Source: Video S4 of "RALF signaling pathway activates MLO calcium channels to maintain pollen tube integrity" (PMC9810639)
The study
The authors work with Arabidopsis pollen carrying a calcium sensor, and with mammalian cells expressing plant proteins, to ask how RALF peptides, their receptors and calcium channels are related in pollen germination and tube growth. RALF4 and RALF19 are small secreted peptides made by the pollen itself.

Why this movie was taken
It is the mutant member of a set of germination recordings that also includes wild type. The label reads "ralf4 ralf19", a double mutant made by CRISPR that lacks both peptides. The green signal is GCaMP6s, a calcium sensor (brighter when cytosolic calcium rises). Grains were spread on agarose germination medium and imaged on an inverted fluorescence microscope with a 20× objective; no peptide is said to be added. Single panel, with one whole grain in view and part of another at the top edge. The printed clock runs from 00:00 to 49:30, apparently min:s, which gives about 30 s per frame over 100 frames. No scale bar is visible in the supplied frames.

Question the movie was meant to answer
What do the calcium signal and the grain itself do over time in pollen lacking RALF4 and RALF19?

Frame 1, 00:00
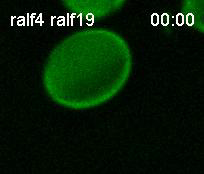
The grain is a vegetative cell enclosing two sperm cells inside a tough, patterned wall. On medium it takes up water, becomes metabolically active, picks one site on its surface and pushes out a tube there by turgor and directed secretion. Work in Arabidopsis shows that cytosolic calcium rises during hydration and again at the future exit site, and that a tip-focused calcium gradient, fed by plasma-membrane channels, then accompanies tube growth. Pollen also secretes RALF4 and RALF19, which bind receptor kinases such as ANX1/2 and BUPS1/2 and LRX wall proteins, and help keep the growing tube intact. This grain makes neither peptide, so the recording asks whether calcium signalling and germination proceed without that self-made signal.

At the start the grain is intact and ungerminated: its outline is a smooth, broad oval with no bulge or tube, and that plump shape suggests it has already taken up water. GCaMP6s gives a moderate, diffuse signal through the cytoplasm with no obvious calcium hotspot marking an exit site. The brighter rim may be peripheral cytoplasm, but wall autofluorescence could contribute. The dimmer zone along one flank is probably an organelle-filled or out-of-focus region that excludes sensor. One frame cannot tell resting calcium from elevated calcium.

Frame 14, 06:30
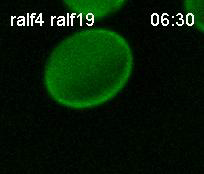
The grain stays quiescent through these six and a half minutes: its cytosolic calcium neither surges nor gathers at a site, and no tube begins to emerge. GCaMP6s remains diffuse, at most slightly dimmer by the end. Because the neighbouring grain seems to fade a little too, bleaching is at least as likely as a small fall in calcium. A brief spike between 30 s frames could be missed, but there is no sustained rise.

The oval neither swells nor bulges, which supports the earlier reading that most water uptake was over before recording began. The dim flank also keeps its place, so the vegetative cell shows no large-scale reorganisation of its contents toward an exit site. Without RALF4 and RALF19, channel-mediated calcium entry may be too weak to start germination, but this quiet period could equally be an ordinary lag, since wild-type grains also vary in when they germinate.

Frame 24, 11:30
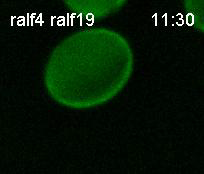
The grain remains ungerminated, and its cytosolic calcium shows no rise for another five minutes. GCaMP6s stays diffuse, neither flaring across the cell nor concentrating under one patch of membrane; it dims by about 9%, and the neighbouring grains dim too, so bleaching explains the loss. A flat signal does not mean calcium transport has stopped: in living plant cells, Ca²⁺ pumps and exchangers continually remove what leaks in, so influx and removal are probably balanced here, with no channel opening large or lasting enough to tip that balance.

The smooth oval is all but unchanged, at most about half a percent longer, which could be the tail of slow water uptake, and the wall still contains the cell without yielding at any exit site. The dim flank broadly persists, so the contents show no clear polar rearrangement. The longer quiet period fits weak calcium entry without RALF4 and RALF19, but a slow or non-viable grain would look much the same.

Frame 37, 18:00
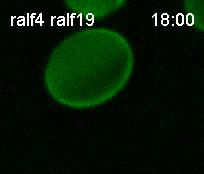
The grain is still dormant at 18 minutes, with no sustained calcium rise and no tube. GCaMP6s stays diffuse and slightly fainter, without a patch brightening under the membrane. The faint drift continues without a step, which fits bleaching better than a discrete fall in calcium.

The grain also stays intact, keeping its smooth oval and showing no leak of sensor into the medium. In other work, tubes lacking RALF4 and RALF19 burst soon after emerging because their thin, newly secreted wall loses its integrity signalling. Here no such wall has been exposed, and the original grain wall probably still carries the turgor load, so this stretch does not test that role. What it shows is an earlier hold, before any visible exit site is set up. Missing peptide signalling to calcium channels could explain it, but a late or inactive grain still could too.

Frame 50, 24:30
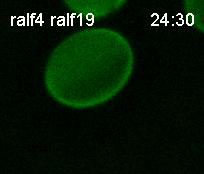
The grain is still quiescent at 24:30, about halfway through the recording, with no germination and no sustained calcium rise. GCaMP6s stays diffuse and close to its 18-minute level. No patch beneath the membrane brightens to mark an exit site, and the oval and its dim flank are essentially unchanged.

The steady signal argues against gross membrane failure. If the plasma membrane had given way, external calcium would probably have flooded in and lit the sensor, or the sensor would have leaked out, and neither is seen. That makes a lysed grain less likely, but a metabolically inactive one is still possible, particularly if autofluorescence supplies part of the signal.

The burst tubes reported in other work also mean that pollen lacking these peptides can germinate, so their loss need not be an absolute block. The long hold here may therefore be a delay, with too little peptide-driven calcium entry to trigger germination promptly; that link remains a guess without the wild-type recording beside it.

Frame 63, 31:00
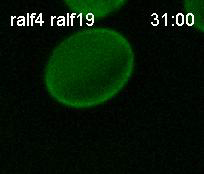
The grain stays ungerminated through 31 minutes, with no sustained calcium rise. GCaMP6s remains diffuse, and no patch lights up beneath the membrane. The oval bears no bulge, but it is not quite static: the vegetative cell has lengthened by nearly 2% since the start, gaining almost nothing in width. Slow water uptake stretching the wall along one axis is a likely cause, and it shows a cell still loading its wall without committing to an exit site.

The interior, the rim and the visible neighbouring grains have all lost about 30% of their starting signal. Such a parallel, gradual loss points to bleaching rather than to a calcium decline in this one cell, and it runs opposite to the rise expected before germination. The visible parts of the neighbours show no surge or tube either, which makes a single defective grain a less complete explanation, though a poor batch or slow conditions could hold them all back.

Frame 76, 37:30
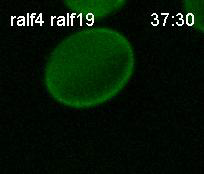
The grain is still ungerminated at 37:30, and its cytosolic calcium shows neither a sustained rise nor a local build-up under the membrane. GCaMP6s stays diffuse and at nearly the same level, and the vegetative cell has neither selected a visible exit site nor lost its contents.

The cell keeps lengthening very slowly, by a few tenths of a percent over these minutes, along its long axis. That steady creep fits a grain whose membrane still holds osmotic pressure and whose wall is giving slightly, rather than one that has already lysed. The dim flank keeps its place and its depth, so the cytoplasm shows no large-scale streaming or polar rearrangement toward an exit site. No calcium rise accompanies the lengthening, so it could be passive swelling and does not by itself show preparation for a tube.

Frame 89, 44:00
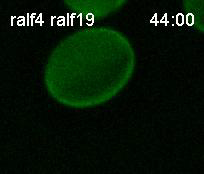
The grain remains ungerminated at 44 minutes, with no sustained calcium rise and no local build-up beneath the membrane, but it is now stretching faster. Its long axis has grown by almost 1% since 37:30, about twice the earlier rate, and is about 3% longer than at the start, while its width has barely changed. The gain is mainly at the end beside the dim flank, as if turgor were straining the wall there. A small slide of the grain could account for part of the shift in position, but not for the added length.

The outline is still smooth and nothing has leaked, so membrane and wall hold. The wild-type grain in the companion recording also lengthens by about 2% before its tube appears, but it does so with repeated strong calcium surges at the exit end. Here the swelling runs without that signal: GCaMP6s stays even, and its fading has almost levelled off in this grain and its neighbours alike. If the cell is alive, calcium entry and removal probably remain balanced at a resting level. Missing RALF4 and RALF19 could keep channel-mediated entry that low, though one mutant grain cannot prove it.

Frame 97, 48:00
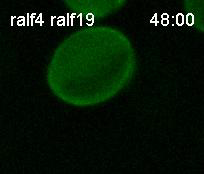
The grain's long hold ends in a sudden partial collapse: its wall or membrane gives way at the end beside the dim flank, and contents begin to leak. Up to 47:00 the cell was still lengthening. At 47:00 that end brightens locally by about 15%, which could be cytoplasm pressing outward at the weak spot or a small local calcium rise. By 47:30, within one 30 s interval, the long axis shortens by about 3% and the projected area falls by about 6%. The far end draws in, while the yielding end stays put and its margin turns broad and soft.

A faint haze of sensor now lies in the medium just outside that soft margin and nowhere else around the grain, and it is still there at 48:00. A focus change fits poorly, because the rest of the outline stays sharp and the neighbours are unchanged; a simple roll would not put signal outside the cell. Turgor driving water and some cytoplasm through a failed exit region fits best, although an out-of-focus bulge may contribute to the haze.

No calcium surge came first. GCaMP6s brightens only about 10% in the main body, and only once the cell has shrunk, so loss of water concentrating the sensor could explain it as well as modest calcium entry. Failure without a preceding calcium rise fits a cell lacking RALF4 and RALF19, peptides that in other work keep pollen tubes from bursting (PMC11591785).

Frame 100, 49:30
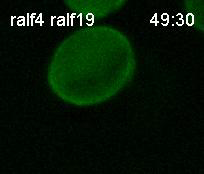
The grain ends the recording collapsed rather than germinated. Over these last 90 seconds it continues to shrink slowly: its long axis loses about another 1%, leaving it about 5% shorter than at 47:00 and now shorter than when recording began. The slow swelling of the whole movie has therefore been undone and more, as expected if turgor was released through a breach.

The margin beside the dim flank stays broad and soft, and the faint haze of sensor persists in the medium outside it. The discharge is limited, since most of the GCaMP6s signal remains inside; the grain may have resealed, or stiff contents may be plugging the gap. The dim band is somewhat brighter than before the collapse, so the contents have probably been redistributed as the cell drew in.

GCaMP6s in the main body holds its small step up without building into a surge or hotspot, so even this leak does not produce the strong calcium flood that full membrane failure might. Across 49:30, then, this grain lacking RALF4 and RALF19 shows no calcium elevation before it collapses and no resolved tube. That fits a need for self-made RALF peptides both to raise calcium for germination and to hold the exit region together, though one grain cannot separate the two roles.

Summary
A pollen grain normally germinates when its hydrated vegetative cell chooses an exit site, lets calcium in through plasma-membrane channels, and uses turgor and directed secretion to push out a tube. Other work shows that secreted RALF4 and RALF19 act through receptor kinases and wall proteins to keep that tube intact (PMC11591785). This grain makes neither peptide. From 00:00 to 47:00 it kept a diffuse GCaMP6s signal with no sustained calcium rise, no lasting hotspot under the membrane and no tube. The signal fell by about a third, mostly before 31:00, but the neighbours faded in parallel, so bleaching explains it. Meanwhile the cell slowly lengthened by about 3%, faster after 40 minutes, probably as water uptake strained the wall. Between 47:00 and 47:30 it partly collapsed: it shrank within one frame, its margin at the end beside the dim flank turned soft, and a faint haze of sensor appeared in the medium just outside. It went on shrinking slowly to 49:30, with only a small step up in GCaMP6s and no surge.

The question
Without RALF4 and RALF19, this grain showed no calcium elevation before it collapsed at about 47:30, and it never formed a resolved tube. In the companion recordings, a wild-type grain fires repeated surges at its exit end, up to about 3.6 times the level in the rest of the grain, and starts a tube at about 28 minutes; the same measurement here never rises above about 1.7. The movie therefore answers the descriptive question clearly for this grain. It answers the causal one only partly: the result fits a need for self-made RALF peptides to drive calcium entry and to protect the exit region, but it is one whole grain, with no peptide added back. Spikes shorter than 30 s could be missed, and in other work wild-type pollen also rests before its calcium oscillations begin (PMC11136663), so the silence alone could include delay.

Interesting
First, the collapse is local. The far end drew in while the end beside the dim flank blurred and leaked, and that end brightened slightly at 47:00, one frame earlier. It may be an aperture where the wall was loosened without the calcium signal and peptide binding that would normally control it. I am confident of the shrinkage and fairly confident of the leak; the haze is faint and could include an out-of-focus bulge. Z-stacks with a membrane dye and faster frames would separate these.

Second, the cell lengthened steadily and then about twice as fast in the last minutes before failing. The wild-type grain also lengthened, by about 2%, before its tube emerged, so swelling itself seems not to need the peptides. My guess is that the mutant reaches the same wall strain but cannot turn it into controlled growth. Measuring many grains, with medium osmolarity varied, would test whether lower turgor prevents collapse.

Third, signal inside rose only about 10% when the grain failed, and most of it stayed inside. A free breach should have let calcium flood in, so the hole may have been small or quickly plugged, or the rise may be only concentration of the sensor by water loss. A calcium-insensitive reference dye and propidium iodide would tell these apart.

